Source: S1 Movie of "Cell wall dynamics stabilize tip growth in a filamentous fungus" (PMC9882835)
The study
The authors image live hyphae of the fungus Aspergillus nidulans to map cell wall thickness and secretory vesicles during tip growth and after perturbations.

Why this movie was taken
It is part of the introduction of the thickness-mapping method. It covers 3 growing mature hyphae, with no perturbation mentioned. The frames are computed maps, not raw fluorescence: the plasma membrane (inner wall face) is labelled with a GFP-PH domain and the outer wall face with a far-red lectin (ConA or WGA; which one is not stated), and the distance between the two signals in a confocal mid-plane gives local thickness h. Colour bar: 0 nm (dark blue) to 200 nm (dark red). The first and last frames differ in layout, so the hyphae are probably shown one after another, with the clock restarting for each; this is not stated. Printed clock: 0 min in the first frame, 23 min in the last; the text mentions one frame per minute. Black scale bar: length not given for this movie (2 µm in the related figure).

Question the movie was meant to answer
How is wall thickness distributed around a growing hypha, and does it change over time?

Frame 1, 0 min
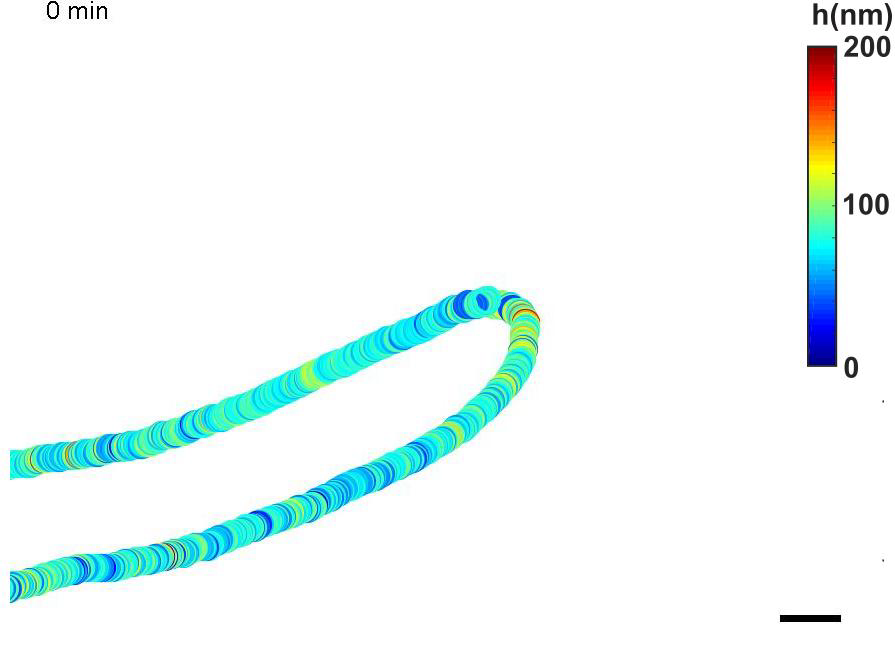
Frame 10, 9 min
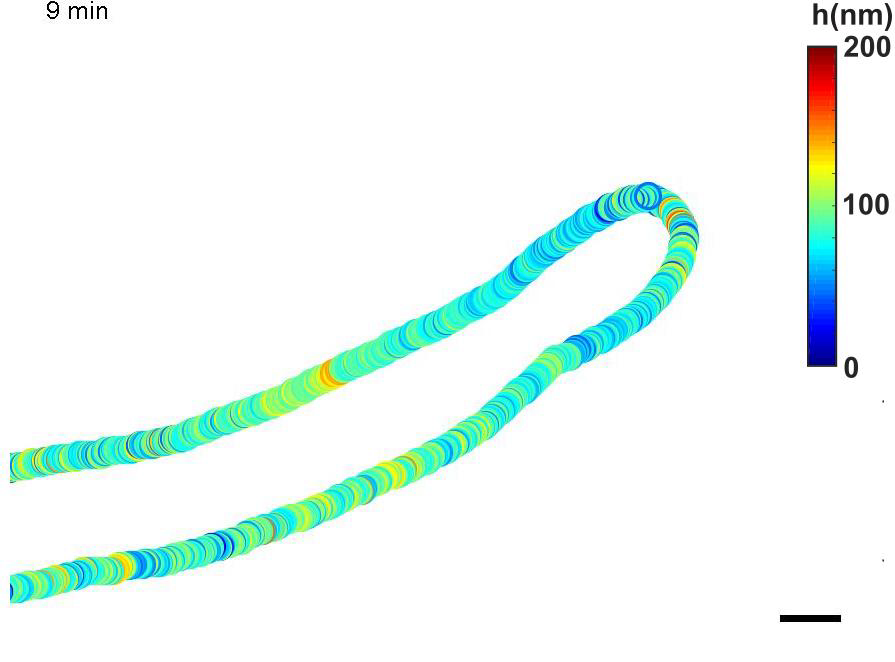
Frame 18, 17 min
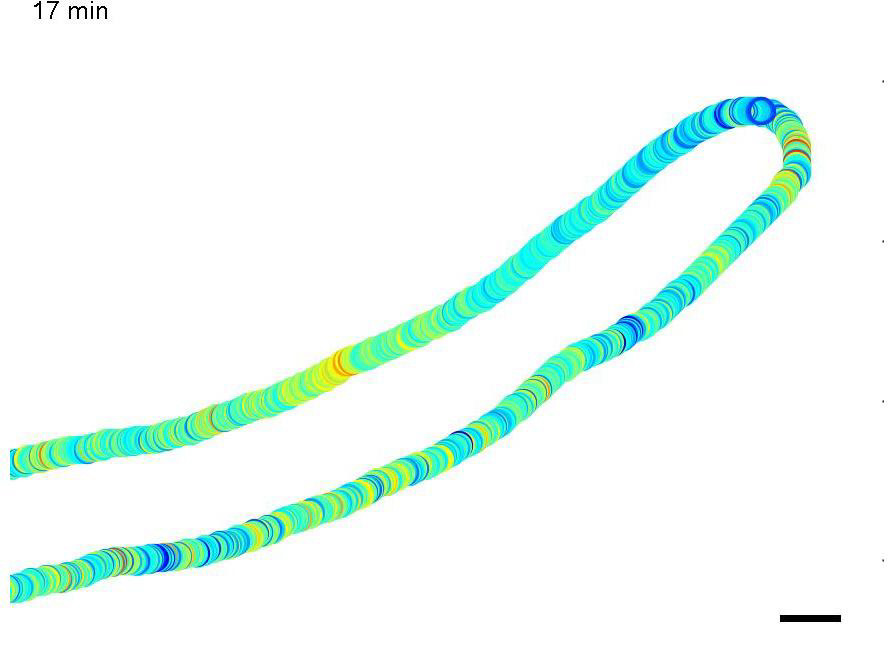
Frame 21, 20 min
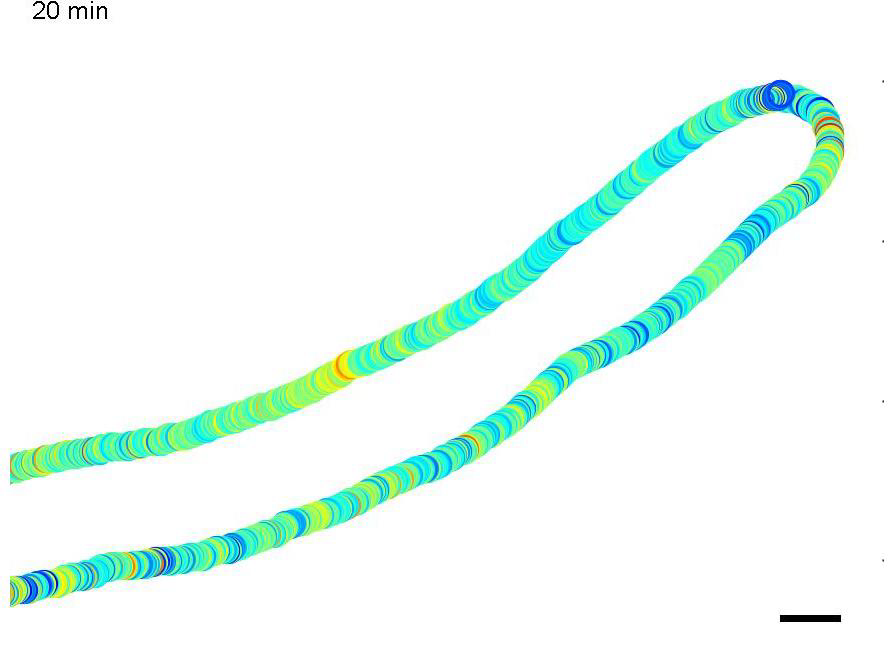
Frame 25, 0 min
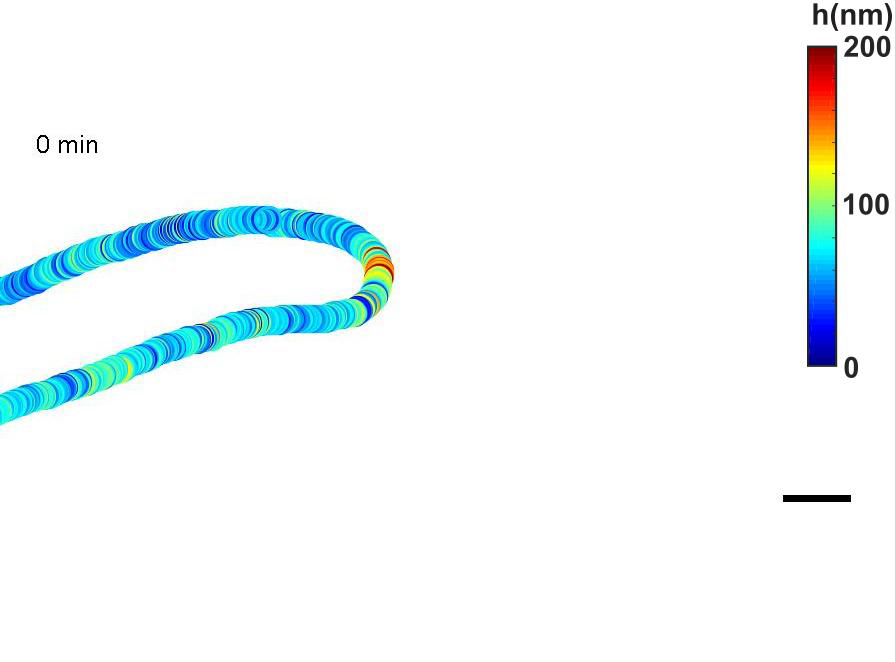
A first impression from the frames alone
The inner (concave) flank of a bend tends to read thicker than the outer (convex) flank, and the thick side swaps when the bend reverses. Seen: in the first hypha the older shaft curves toward the upper side, and the upper, concave flank becomes the thicker one. In the second and third hyphae the older shaft curves downward, and the lower, concave flank is the thicker one. When those two hyphae bend back (second about 16-21 min, third about 14-20 min), the young upper flank, now concave, reads higher than the convex lower flank opposite, which includes the thin 45-60 nm stretch. A fixed channel offset would not swap sides within one cell. A simple 'convex curvature reads thick' bias, which might explain the apex, has the wrong sign here. Inference: the outer side of a turn is stretched more per unit of wall delivered, or the inner side keeps receiving wall while expanding less, so bends would be recorded as thickness asymmetry. Exception: near the first hypha's tip and lower notch the pattern is mixed.

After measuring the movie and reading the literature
Inner side of hyphal bends reads slightly thicker
In wall-thickness maps of six fungal filaments, the inner side of bends tends to read a few nanometres thicker than the outer side once each filament's constant side-to-side difference is removed, but most single bends break the rule and no rotated sample was imaged to exclude a measurement error.

A hypha that turns must lengthen its outer side more than its inner side, so a bend might leave a thinner outer wall. The first reader saw such a rule in three hyphae, with the thick side swapping when the bend reverses.

The decisive control, imaging one bend before and after rotation, is not available, and bend by bend the rule fails: 5 of 13 segments in S1 have the predicted sign (4 of the 6 longest). The young second bends average +2.5 nm in hypha 2 and -3.0 nm in hypha 3, and hypha 1 keeps curving upward while its thick side changes to the lower flank. The straight shaft of hypha 2 is as lopsided (-14.8 nm) as its bend. In S2 the upper flank is thicker almost everywhere, in 19 of 20 bins.

Still, flank asymmetry is in the maps: it is fixed in place and reproducible (0.83-0.91). The old bends of hyphae 2 and 3 read 12 and 11 nm thicker on the concave flank in every frame. And when each hypha's constant difference is set aside, curvature and asymmetry correlate positively in 6 of 6 hyphae from four movies (joint p=0.001), and still do with shaft direction removed (p=0.004), although no hypha is significant alone and hypha 1 and S4 fall to 0.04 and 0.14. This test was added after a first draft that rejected the rule; it is post hoc and includes one very short record.

The argument that a fixed channel offset cannot swap sides is wrong: thickness is measured along the wall normal, so an x offset adds to one flank where the hypha rises and to the other where it falls. It describes hypha 1 better than curvature (R2 0.38 versus 0.02) but hypha 3 not at all, and direction also correlates with one sign in 6 of 6 hyphae (joint p=0.035). By eye, Fig 1E agrees with the bend rule at two peaks and contradicts it at two troughs.

I infer a mixture: mostly local differences and direction-dependent error near the stated 10-20 nm precision, plus a small bend-linked term whose cause is untested. Equal delivery with simple stretching would predict about 320 nm per rad/um; S1 slopes are 34-135.

The source passages and figures I opened do not compare bend flanks, and searches found no report. It is worth a rotation control, not yet a finding about wall growth.

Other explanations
1. Uniform channel offset. It CAN swap sides within one cell, because U-L = 2(dy cos theta - dx sin theta); the first reader's exclusion is geometrically wrong. For: direction correlation has the same sign in 6/6 hyphae (joint p 0.035; S1 alone 0.25); cell 1 fits dx about 14 nm, R2 0.38 vs 0.02 for curvature; whole-contour dx +12, +12, +13 nm in S1, though confounded with apex thickening. Against: R2 0.10-0.19 in cell 2, about 0 in cell 3; whole-contour dx in other movies is -0.4, +4, -51, -0.2, +12; curvature effect survives its removal; bead calibration. Sole cause about 15%; contributor likely.

2. Real bend-linked wall difference: about 30%, see best explanation.

3. Real local heterogeneity unrelated to bending that happens to line up. For: lab-fixed thick marks in S4 Fig, lopsided straight shaft. Against: joint test. About 35% as the main source of the bend correlation.

4. Optical or fitting bias with curvature. Sign of blur bias would match, but my estimate is under 1 nm at bend radii of 10-15 um (inferred, not simulated); unknown bias from the peak-asymmetry correction is untested. About 20%.

5. Digitising error: unlikely, odd/even agreement 0.83-0.91.

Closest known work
PMC9882835 (source, opened by passages): same maps and method; tip/side ratio and lab-fixed marks. Left as new: a comparison of concave and convex flanks. PMC6347293 (brown algal tip growth, opened by passages): wall thickness along a tip-growing cell, corrected for skewed sections; no match for bend or concave. PMC5954143 (chromatic shift, abstract only): shift in samples often deviates from prediction; relevant to the offset rival. PMC11563782 (hyphal bending tests, abstract only): stiffness, not thickness. Four searches found no paper on concave-thick walls in turning hyphae; only open titles and abstracts are covered.

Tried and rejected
My first report called the rule not real. The joint test across six hyphae went against that and I withdrew it. Pooled point-wise p (1e-21) rejected as pseudoreplicated. Lag between bend and asymmetry inconsistent (about -4, 0 to +1, +1 to +2 um). No consistent change with wall age: first-3/last-3 frame correlations 0.17/0.27, 0.55/0.56, 0.53/0.34. S5 and S7 regressions too variable. Fig 1E only by eye; figure pixels were not available to scripts.

